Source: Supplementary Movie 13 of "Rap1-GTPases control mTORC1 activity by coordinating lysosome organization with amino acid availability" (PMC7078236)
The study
The authors work with cultured human cells. They change the level or activity of the small GTPases Rap1A and Rap1B, or the supply of amino acids, and examine lysosomes, the actin cytoskeleton and signalling by the kinase complex mTORC1.

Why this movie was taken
It is one of a pair (Movies 13 and 14) comparing lysosomes in control cells and in cells depleted of Rap1A and Rap1B by siRNA. From the order of the files this one is probably the control siRNA cell, but the text available does not confirm which of the two it is. The cells are U2OS (human osteosarcoma) expressing LAMP1-mCherry, which marks lysosomes and is shown in white on black. It is a live confocal recording at a single plane, in one panel, with no marker for the nucleus or the cell edge. The printed clock runs from 0 to 179 s, and 180 frames give about 1 s per frame. Scale bar 10 µm, in the first frame.

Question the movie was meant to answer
Where are the LAMP1-mCherry vesicles in the cell, and how, if at all, do they move over about three minutes?

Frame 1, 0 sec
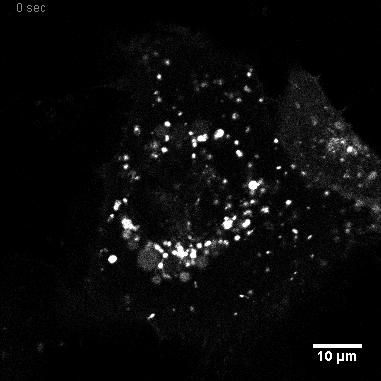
This U2OS cell keeps a population of lysosomes, the acidic compartments where it degrades endocytosed and autophagic cargo and where amino acid supply is sensed to recruit and activate mTORC1. LAMP1 is a lysosomal membrane protein, also found on late endosomes, so LAMP1-mCherry reports where these organelles are, not their acidity or mTORC1 activity. In mammalian cells generally, dynein carries lysosomes along microtubules toward the centrosome and kinesins carry them outward, while actin and contacts with other organelles can hold them in place. The experiment asks whether Rap1 helps set that distribution; this is probably the control siRNA cell, though that is unconfirmed.

At the start, the main cell has a mainly perinuclear pool with a scattered outer one. Bright lysosomes form a broken ring around a vesicle-poor area roughly 20 µm across, almost certainly the unlabelled nucleus, and crowd most densely along one side of it. Single, smaller vesicles lie well out in the cytoplasm. Next to the dense cluster sit larger, dimmer bodies, one nearly 5 µm wide, perhaps swollen endolysosomes. The neighbouring cell shows more diffuse label, perhaps from different expression or height relative to the focal plane. Motion cannot be judged yet.

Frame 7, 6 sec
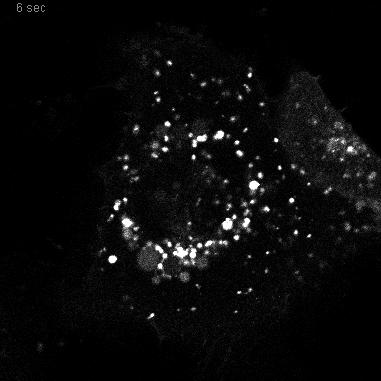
The cell is holding its perinuclear lysosomes nearly still while many outer ones shuffle locally. Around the presumed nucleus, the bright clusters and the large dim bodies keep their places and neighbours over 6 s, which suggests crowding or tethering to the cytoskeleton or other organelles, though LAMP1 cannot show which.

Farther out, several single vesicles end about 0.5-1 µm from where they began, in different directions, so this interval shows no collective shift inward or outward. Most of these net speeds, roughly 0.1-0.2 µm/s, fit constrained diffusion or short, reversing transport. One dim vesicle toward the neighbouring cell does better: it covers nearly 3 µm obliquely inward by 6 s (about 0.5 µm/s, fastest near the end), which probably needs a microtubule motor. One small vesicle beside the dense side of the ring brightens within the first second, more likely by entering the focal plane than by forming there, and then creeps about 1 µm sideways.

Toward the cell's outer edge, two vesicles apparently joined by a thin LAMP1-positive link move slightly apart. A membrane tubule or two vesicles on one track could explain this; no fission is resolved.

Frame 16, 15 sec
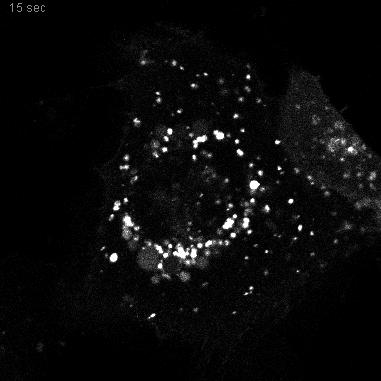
The cell's two lysosome pools now differ more clearly: the perinuclear pool stays anchored, while a few outer vesicles make longer, directed moves. At the margin on the sparse side of the nucleus, one LAMP1 vesicle travels about 3.6 µm away from the nucleus in a consistent direction over 9 s, averaging about 0.4 µm/s. Its persistence fits motor transport along a microtubule, probably by a kinesin, better than free diffusion, although microtubules are not labelled. Nearer the nucleus, a bright vesicle instead moves inward by about 1.5 µm, creeping at first and moving fastest in the last second, so traffic remains bidirectional with no net redistribution.

The large dim bodies and densest cluster hold position. One compact perinuclear group loosens from a round clump into an elongated one, suggesting adjacent lysosomes sliding past each other within the crowd; fission or fusion cannot be distinguished.

The apparently linked outer pair has drawn closer again, which weakens any reading of progressive separation.

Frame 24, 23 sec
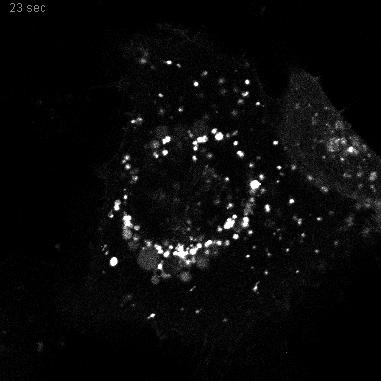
The cell keeps reshuffling its lysosomes locally, while its nuclear ring and large dim bodies stay in place. On the sparse side, the bright lysosome that was moving inward touches a ring neighbour by about 16 s, presses on more slowly and stays beside it. Contact like this can precede kiss-and-run or full fusion, but no exchange or merger is resolved.

The interval's longest run is toward the neighbouring cell, where a bright vesicle waits until about 18 s and then covers some 3 µm sideways to the nucleus by 23 s (about 0.7 µm/s). A pause followed by a run fits a motor engaging or a tether releasing. Elsewhere on the sparse side, a small vesicle travels roughly 1.5 µm along the ring, fastest over the first three seconds, and stays stretched after it slows, so a drawn-out membrane explains its shape better than motion during the scan.

Just outside the ring, a large bright lysosome drifts only about 0.1 µm/s. In the outer cytoplasm beyond the dense cluster, a close pair becomes one elongated profile, from fusion or overlap. These mixed movements still produce no net inward or outward redistribution.

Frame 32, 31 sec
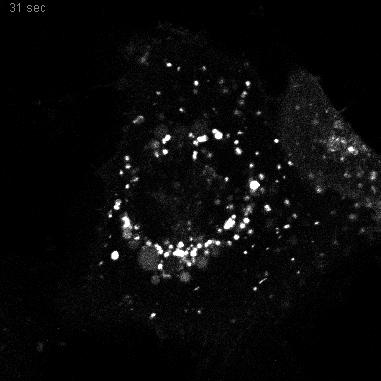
The cell's outer lysosomal compartment appears to be remodelling its membrane. Beyond the ring, in the outer cytoplasm, a vesicle with a short LAMP1-positive extension gives way by about 26 s to a round body and a thin, roughly 2 µm streak separated from it. A small punctum nearby drifts in to meet the streak's far end at about the same time. A motor may be pulling a tubule off the lysosome along a microtubule, but a second elongated vesicle leaving the same spot could look alike; scission itself is not resolved.

On one flank of the ring, a small lysosome travels steadily along the nuclear edge for about 2 µm (roughly 0.25 µm/s), so even the perinuclear pool has mobile members beside its anchored ones. On the sparse side, two ring lysosomes close up into one elongated profile by 30 s, through contact or fusion. The large bright lysosome just outside the ring drifts about 1 µm, partly inward. The dim bodies stay fixed, and the overall distribution is unchanged.

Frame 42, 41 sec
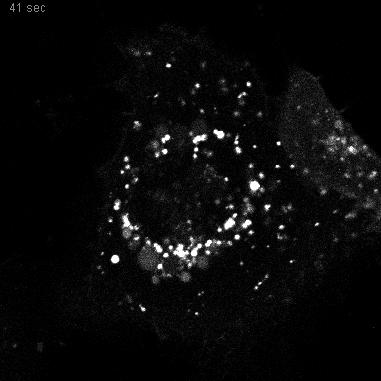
The cell keeps its perinuclear lysosomes anchored while individual outer ones travel in different directions. Beyond the dense side of the ring, one small vesicle makes a short run of about 2 µm away from the nucleus between 32 and 35 s, at roughly 0.6 µm/s, and then stops. In the outermost cytoplasm, another waits until about 35 s, then moves about 2.5 µm mostly sideways to the nucleus, fastest near the end. Its narrow LAMP1-positive extension swings to the front as it sets off, as if the membrane were being pulled from its leading tip. Such waits, runs and stops fit intermittent motor engagement on microtubules, though release from a tether is possible.

The thin LAMP1-positive streak stays beside its round body and now looks like a row of small puncta. A tubule may be beading or breaking up, but separate vesicles on one track could look the same.

On the sparse side, an elongated ring profile resolves into two lysosomes by about 36 s, so such a profile can mean contact rather than fusion. The large bright lysosome, earlier drifting partly inward, now moves slightly outward. No net redistribution follows, and the dim bodies stay put.

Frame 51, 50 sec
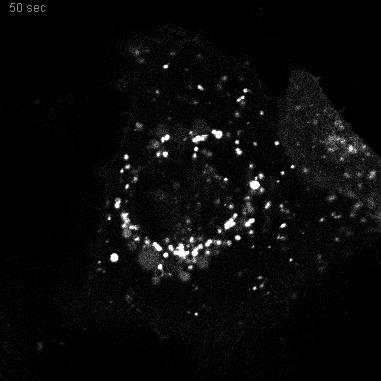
The cell continues small-scale, bidirectional lysosome traffic around an anchored perinuclear pool. In the outer cytoplasm beyond the dense side of the ring, the row of LAMP1 puncta loses its alignment by about 46 s and ends as a loose cluster. This argues against a single intact tubule persisting there. Either a tubule has fragmented or separate vesicles have left a common track; scission is still unresolved.

The outermost vesicle that had just set off continues another 2 µm or so, now inward (about 0.5 µm/s), until it reaches a dim, blurred body. It then fades over 45-47 s, most likely by leaving the focal plane, so its loss is not evidence of degradation or fusion.

On the opposite side of the nucleus, a small lysosome moves inward by about 1.5 µm, mainly after 45 s, and its elongated neighbour by roughly 0.7 µm, consistent with dynein-driven steps or local cytoplasmic movement. Beyond one flank of the ring, another vesicle shifts about 1.7 µm obliquely outward. The large bright lysosome just outside the ring now barely moves, and the dim bodies stay fixed. The overall distribution is unchanged.

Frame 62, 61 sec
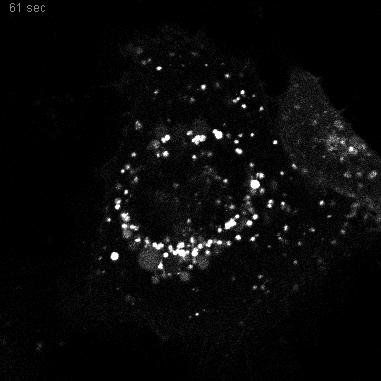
The cell keeps pulling lysosomes apart and bringing them together locally while its perinuclear pool stays anchored. At the outer edge of the dense side's flank, an elongated profile stretches, then resolves by about 54 s into two lysosomes that end roughly 1.5-2 µm apart. Touching organelles that separate explain this best, though fission cannot be excluded, and it again shows that elongation need not mean fusion.

On the sparse side, the upper of two stacked lysosomes moves about 1.5 µm outward to join a ring cluster by 56 s, while its companion stays behind; no merger is resolved. One flank lysosome barely moves until about 57 s, then travels over 1 µm along the nuclear edge at roughly 0.3 µm/s. This pause-and-run behaviour is consistent with intermittent motor engagement or release from a tether, and extends it to the perinuclear pool.

The large bright lysosome and dim bodies hold position, and the overall distribution is unchanged.

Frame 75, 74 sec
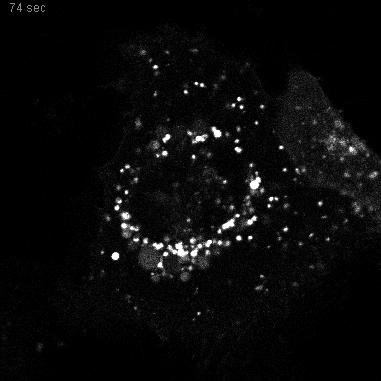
The cell keeps running short, intermittent lysosome movements around its anchored perinuclear pool. At the margin of the sparse side, one small vesicle moves outward by about 2 µm, mostly between 63 and 68 s (roughly 0.4 µm/s), slips back slightly and then advances again. This is a likely sign of kinesin and dynein alternating on a microtubule, although neither motors nor tracks are labelled. A vesicle nearer the neighbouring cell stays put until about 70 s, then jumps about 1.5 µm by 73 s, the fast phase expected when a motor engages or a tether releases.

The two flank lysosomes that parted by 54 s close up again by about 66-68 s and look like one elongated profile, so the same organelles can dock more than once. Farther out on the sparse side, a single bright profile elongates by 65 s and resolves into two puncta about 1 µm apart by 74 s. Fission or the parting of two touching lysosomes would both fit. In the ring, a small lysosome closes up against its largest bright neighbour, without a resolved merger. The large dim bodies and the overall distribution remain unchanged.

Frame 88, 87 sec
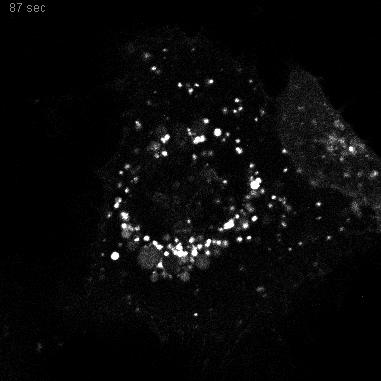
The cell again separates touching lysosomes along its nuclear ring, while most of the ring stays anchored. On the sparse side, a small lysosome abutting a large bright one is distinct by about 76 s and edges outward until their centres sit roughly 3 µm apart at 87 s, moving fastest in the last 4 s. On one flank, the re-docked pair parts a second time by about 78-80 s and ends about 2 µm apart. Contact, separation and renewed contact of the same two organelles fit reversible docking better than fission.

Beyond the dense side, a vesicle that stood still until about 77 s moves steadily inward by some 4 µm by 87 s (about 0.4 µm/s), dimming on the way, as expected of dynein transport that also drifts out of focus. In the outer cytoplasm of the sparse side, a compact group loosens slightly. A dim, blurred vesicle beyond it appears to brighten at about 86 s and move about 2 µm toward the group by 87 s (near 1 µm/s), probably a motor-driven run that brings it into the focal plane.

Beyond the flank, dim puncta form a short arc, perhaps along a shared track. The dim bodies and overall distribution remain unchanged.

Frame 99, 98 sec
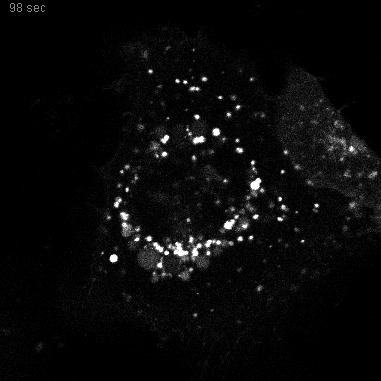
The cell now completes the delivery of one vesicle to a group in its outer cytoplasm. On the sparse side, the vesicle that had come into focus beyond the group keeps approaching, mostly sideways to the nucleus. It covers about 2.5 µm more, now at only 0.3 µm/s, and lies against a group member by about 95-96 s, making one wide profile. A run that slows into contact fits motor transport ending in docking; fusion is not resolved. Nearby, a small punctum appears at about 91 s and travels roughly 1.5 µm sideways; it may have parted from an adjacent vesicle or entered the focal plane.

The small ring lysosome that left its large bright neighbour keeps moving away, now slowly and steadily (about 0.15-0.2 µm/s), to sit over 4 µm from it. This further supports contact without fusion.

Beyond the flank, the arc of puncta tightens into a short row as one moves outward about 1 µm and another, still until about 94 s, moves inward. The dim bodies and overall distribution are unchanged.

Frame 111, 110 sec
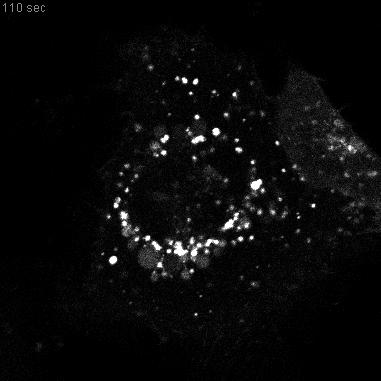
The cell continues brief stop-and-start lysosome runs in its outer cytoplasm, while the ring, dense cluster and large dim bodies stay anchored. On the sparse side, one of a close pair leaves its partner and covers roughly 2 µm in 2-3 s to a brighter vesicle, near the speed of uninterrupted motor transport. A neighbouring bright vesicle closes on the same group more slowly, moving nearly 2 µm. Nearby, another moves about 2 µm outward onto a dimmer vesicle by 102 s, and only one bright profile remains clear by 110 s. Fusion or docking could produce this, as could overlap in depth.

At the border with the neighbouring cell, the vesicle that had jumped at 70-73 s stays still until 102 s, runs about 2 µm back along the same path by 106 s and stops again almost where it began. A reversal on one path is what opposing motors on a shared microtubule would produce, although an elastic tether could also pull it back. On the flank, the short row loosens as one lysosome moves inward by 1.5-2 µm. Movement remains bidirectional, without net redistribution.

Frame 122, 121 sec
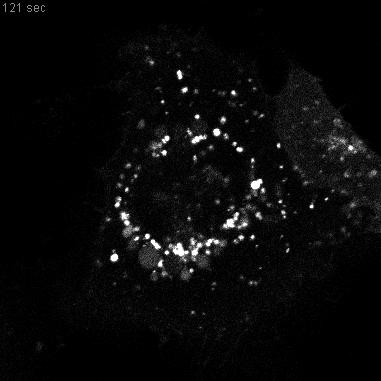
The cell launches two fast runs in its outer cytoplasm, while the ring, dense cluster and large dim bodies stay anchored. Near the neighbouring cell, a small punctum leaves a flank group at about 112 s, slips past a stationary bright lysosome at 113-115 s and is some 6 µm farther out by 117 s, averaging over 1 µm/s, before it nearly stops. Because it is already visible on the near side of that lysosome, it passed by rather than budding off. On the flank, a vesicle waits until about 116 s, then runs some 4.5 µm sideways to the nucleus by 121 s, peaking at about 1.5 µm/s before slowing. Both speeds fit motor transport far better than diffusion.

On the sparse side, a close pair pivots into one elongated profile, probably by contact. Its former neighbour drifts, then moves inward by about 2 µm, mainly after 117 s, consistent with dynein transport. Outward, inward and sideways traffic thus coexist, without net redistribution.

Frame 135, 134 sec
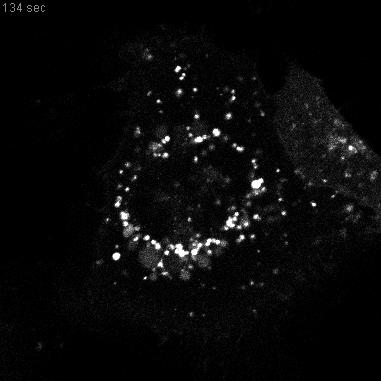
The cell carries one outer vesicle through the longest run so far while its perinuclear pool stays anchored. Beyond the flank, the vesicle that set off at 116 s goes on another 3.5 µm or so sideways to the nucleus by about 125 s, making some 8 µm in all. It then pauses and slips back about 0.5 µm, as if a motor had let go or met an opposing one. It looks stretched along its path.

In the sparse-side outer cytoplasm, the pair that had pivoted into one elongated profile resolves by about 128-130 s into an upper body and a smaller lower pair 1.5-2 µm away, supporting contact rather than stable fusion. Nearby, one profile elongates and gives two puncta over 1 µm apart by 134 s; touching lysosomes parting or fission would both fit.

Closer to the ring, a bright lysosome waits until about 125 s, then steps nearly 1 µm outward within 3 s and creeps on. A dim, mid-sized body travels about 1.5-2 µm, partly inward, so dim bodies are not all fixed; the large ones beside the dense cluster remain so. Near the neighbouring cell, the small punctum that had stopped resumes moving outward by about 1.5 µm. The overall distribution is unchanged.

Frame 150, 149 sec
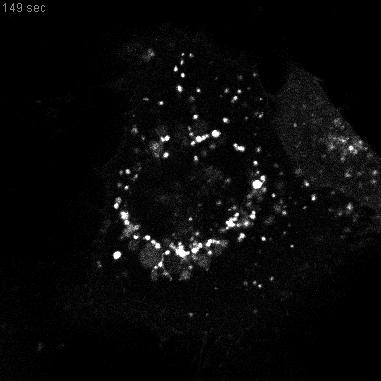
The cell keeps making and breaking lysosome contacts along its nuclear ring while the dense cluster and large dim bodies stay anchored. On the sparse side, a small ring lysosome brightens from about 136 s, slides some 2-2.5 µm along the nuclear edge, mainly after 141 s, and reaches an existing pair by about 146 s. By 149 s the three form a compact profile, from tight docking, overlap or fusion. On the flank facing the neighbouring cell, a small lysosome edges away from the largest bright one until a narrow gap shows, so close contact again loosens without stable fusion.

Just outside the ring, a bright lysosome barely moves until about 142 s, then steps some 1.1 µm inward within about 2 s, as expected from brief dynein engagement or tether release. Farther out, the sparse-side group spreads into a loose file of puncta, its outermost members reaching about 2 µm farther from the nucleus, mainly after 142 s. A shared microtubule could align them, although the track is unlabelled. Inward and outward moves still coexist, without net redistribution.

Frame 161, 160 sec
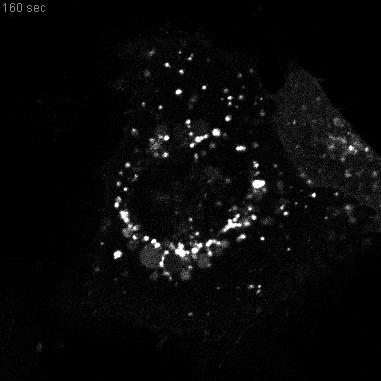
The cell tightens several lysosome contacts along its nuclear ring while its outer traffic stays mixed. On the flank facing the neighbouring cell, a small lysosome beside the largest bright one swings around its surface, mainly after 154 s, and by 158-160 s the two form one wide profile. Docking or overlap is likely, and earlier pairs that came apart caution against calling it fusion. Near the dense side, several bright lysosomes line up by about 151-153 s into a strip of roughly 4 µm. In the cleft between two of the large dim bodies, a lysosome draws out into a band of about 2.5 µm that reaches a second bright lysosome by about 159-160 s. A tubule or lysosomes squeezed between the bodies could explain it.

On the sparse side, a bright vesicle moves inward by about 1.5 µm, mostly by 154 s, then slows beside small puncta near the ring, consistent with dynein transport ending in docking or tethering. The loose file farther out loses its alignment as one member moves over 1.5 µm outward and sideways. At the far margin, a dim blurred body resolves into two by about 152-153 s, and one starts inward after 157 s. The large dim bodies and overall distribution are unchanged.

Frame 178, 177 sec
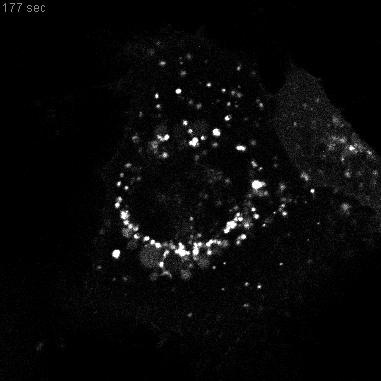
The cell brings two lysosomes in toward the nucleus on long, slow runs. At the sparse-side margin, the dim vesicle that had just started inward travels about 5 µm more at roughly 0.3 µm/s, sharpening as it comes into focus. Outside the dense side, a bright vesicle that was still until about 161 s moves some 4-5 µm, largely inward, and reaches a ring-side pair by about 172-174 s. Both fit dynein transport, the second ending in contact.

Beyond the dense side, one member of a triplet runs in a different direction, over 4 µm mostly sideways by about 166 s (roughly 0.7 µm/s), then stops.

Near the dense side, the bright strip breaks up into a row of round lysosomes by 177 s, so it was probably closely packed organelles rather than one tubule. On the sparse side, an elongated profile resolves into a row of puncta by about 168 s, then folds into a compact clump, which docking explains without fusion. Beside the largest bright lysosome, the small partner dims but remains apposed. The large dim bodies stay put, with the LAMP1 band still between them.

Over nearly three minutes, this cell combines a mostly anchored perinuclear pool with multidirectional outer traffic and no visible net redistribution; Rap1's contribution requires comparison with the paired movie.

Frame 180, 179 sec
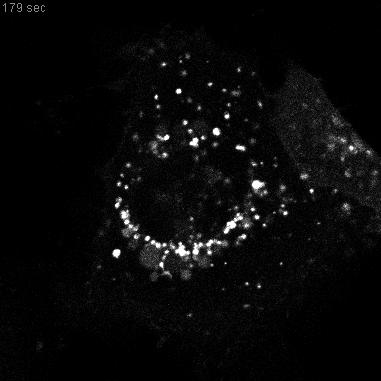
The cell is caught in little more than its usual local jostling: over the last 2 s most lysosomes, including the nuclear ring, the dense cluster and the large dim bodies, keep their places to within a few tenths of a micrometre.

The clearest movement is on the flank facing the neighbouring cell, where a small lysosome swings about 0.8 µm around a close partner and separates more clearly from it. A brief motor pull or release from a contact could do this. In the sparse-side outer cytoplasm, two dim puncta close into one elongated profile, but earlier such profiles came apart, so fusion should not be inferred. The small partner of the largest bright lysosome stays apposed.

The recording thus ends with the arrangement it began with: a perinuclear pool and scattered outer vesicles. Individual outer runs have not added up to net redistribution, although three minutes in one plane cannot exclude slower change.

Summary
In this U2OS cell, lysosomes form an anchored pool around the presumed nucleus and a mobile outer pool. Dynein and kinesins on microtubules are known to move such organelles both ways (PMC9452499), while tethers and crowding can hold them; perinuclear lysosomes are less mobile in other cells too (PMC12864862). LAMP1-mCherry reports only where they are. From 0 to 179 s the broken nuclear ring, its dense side and the large dim bodies largely kept their places: over 10 s a ring lysosome typically shifted 0.2 µm, an outer one 0.6 µm. Outer lysosomes paused, ran a few micrometres and sometimes reversed. One moved outward at about 0.4 µm/s by 15 s; one at the cell border jumped at 70-73 s and retraced its path at 102-106 s. Two exceeded 1 µm/s: one passed a stationary lysosome at 112-117 s, and a flank vesicle ran about 8 µm sideways at 116-125 s. A dim vesicle moved about 7 µm inward at 157-177 s. Such runs probably reflect motor transport. Inward and outward moves balanced, so the cell kept its distribution while exchanging positions and neighbours locally.

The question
This movie answers the question clearly for one focal plane. LAMP1 vesicles concentrate around the nucleus, most densely along one side, with single vesicles scattered toward the periphery. The ring and large dim bodies stay the same throughout, while the outer pattern keeps changing. The median distance of the brightest vesicles from the nuclear centre stays near 14 µm, and the mean radial shift is close to zero. Outer runs go in all directions, mostly 1-5 µm. Speeds are approximate because vesicles can leave the plane or be mistaken for neighbours. The effect of Rap1 is not answered: the siRNA identity is unconfirmed. The Movie 14 cell gathers its lysosomes in a tighter cluster, but typical 10 s displacements across each whole field are similar (about 0.25 and 0.23 µm), and two cells cannot establish a difference.

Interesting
First, the large dim bodies, one nearly 5 µm wide, stay fixed with bright lysosomes at their edges. LAMP1 signal fills the largest evenly, without a brighter rim, and by 160 s a LAMP1-positive band links two lysosomes in the cleft between two bodies. They may be swollen endolysosomes or macropinosomes receiving lysosomes. Their presence is certain, their identity is not. Dextran pulse-chase, pH and PI(3)P probes, and correlative electron microscopy could test this.

Second, lysosomes repeatedly touch and part. One flank pair parts by 54 s, closes up by 66-68 s and parts again by 80 s. This could be kiss-and-run exchange, known between late endocytic organelles (PMC8186482), or simple docking. I am fairly confident of contact without stable fusion, but exchange is unknown. Two dextran loads in different dyes, imaged in fast 3D, would show whether contents mix.

Third, a thin streak of about 2 µm, separate from a round body by 26 s, becomes a row of puncta by 41 s and a loose cluster by 50 s. A lysosomal tubule may have fragmented, though separate vesicles on one track fit as well; confidence is low. Super-resolution imaging with labelled microtubules, and blocking kinesin-1 (KIF5B) or dynamin 2, could distinguish these.

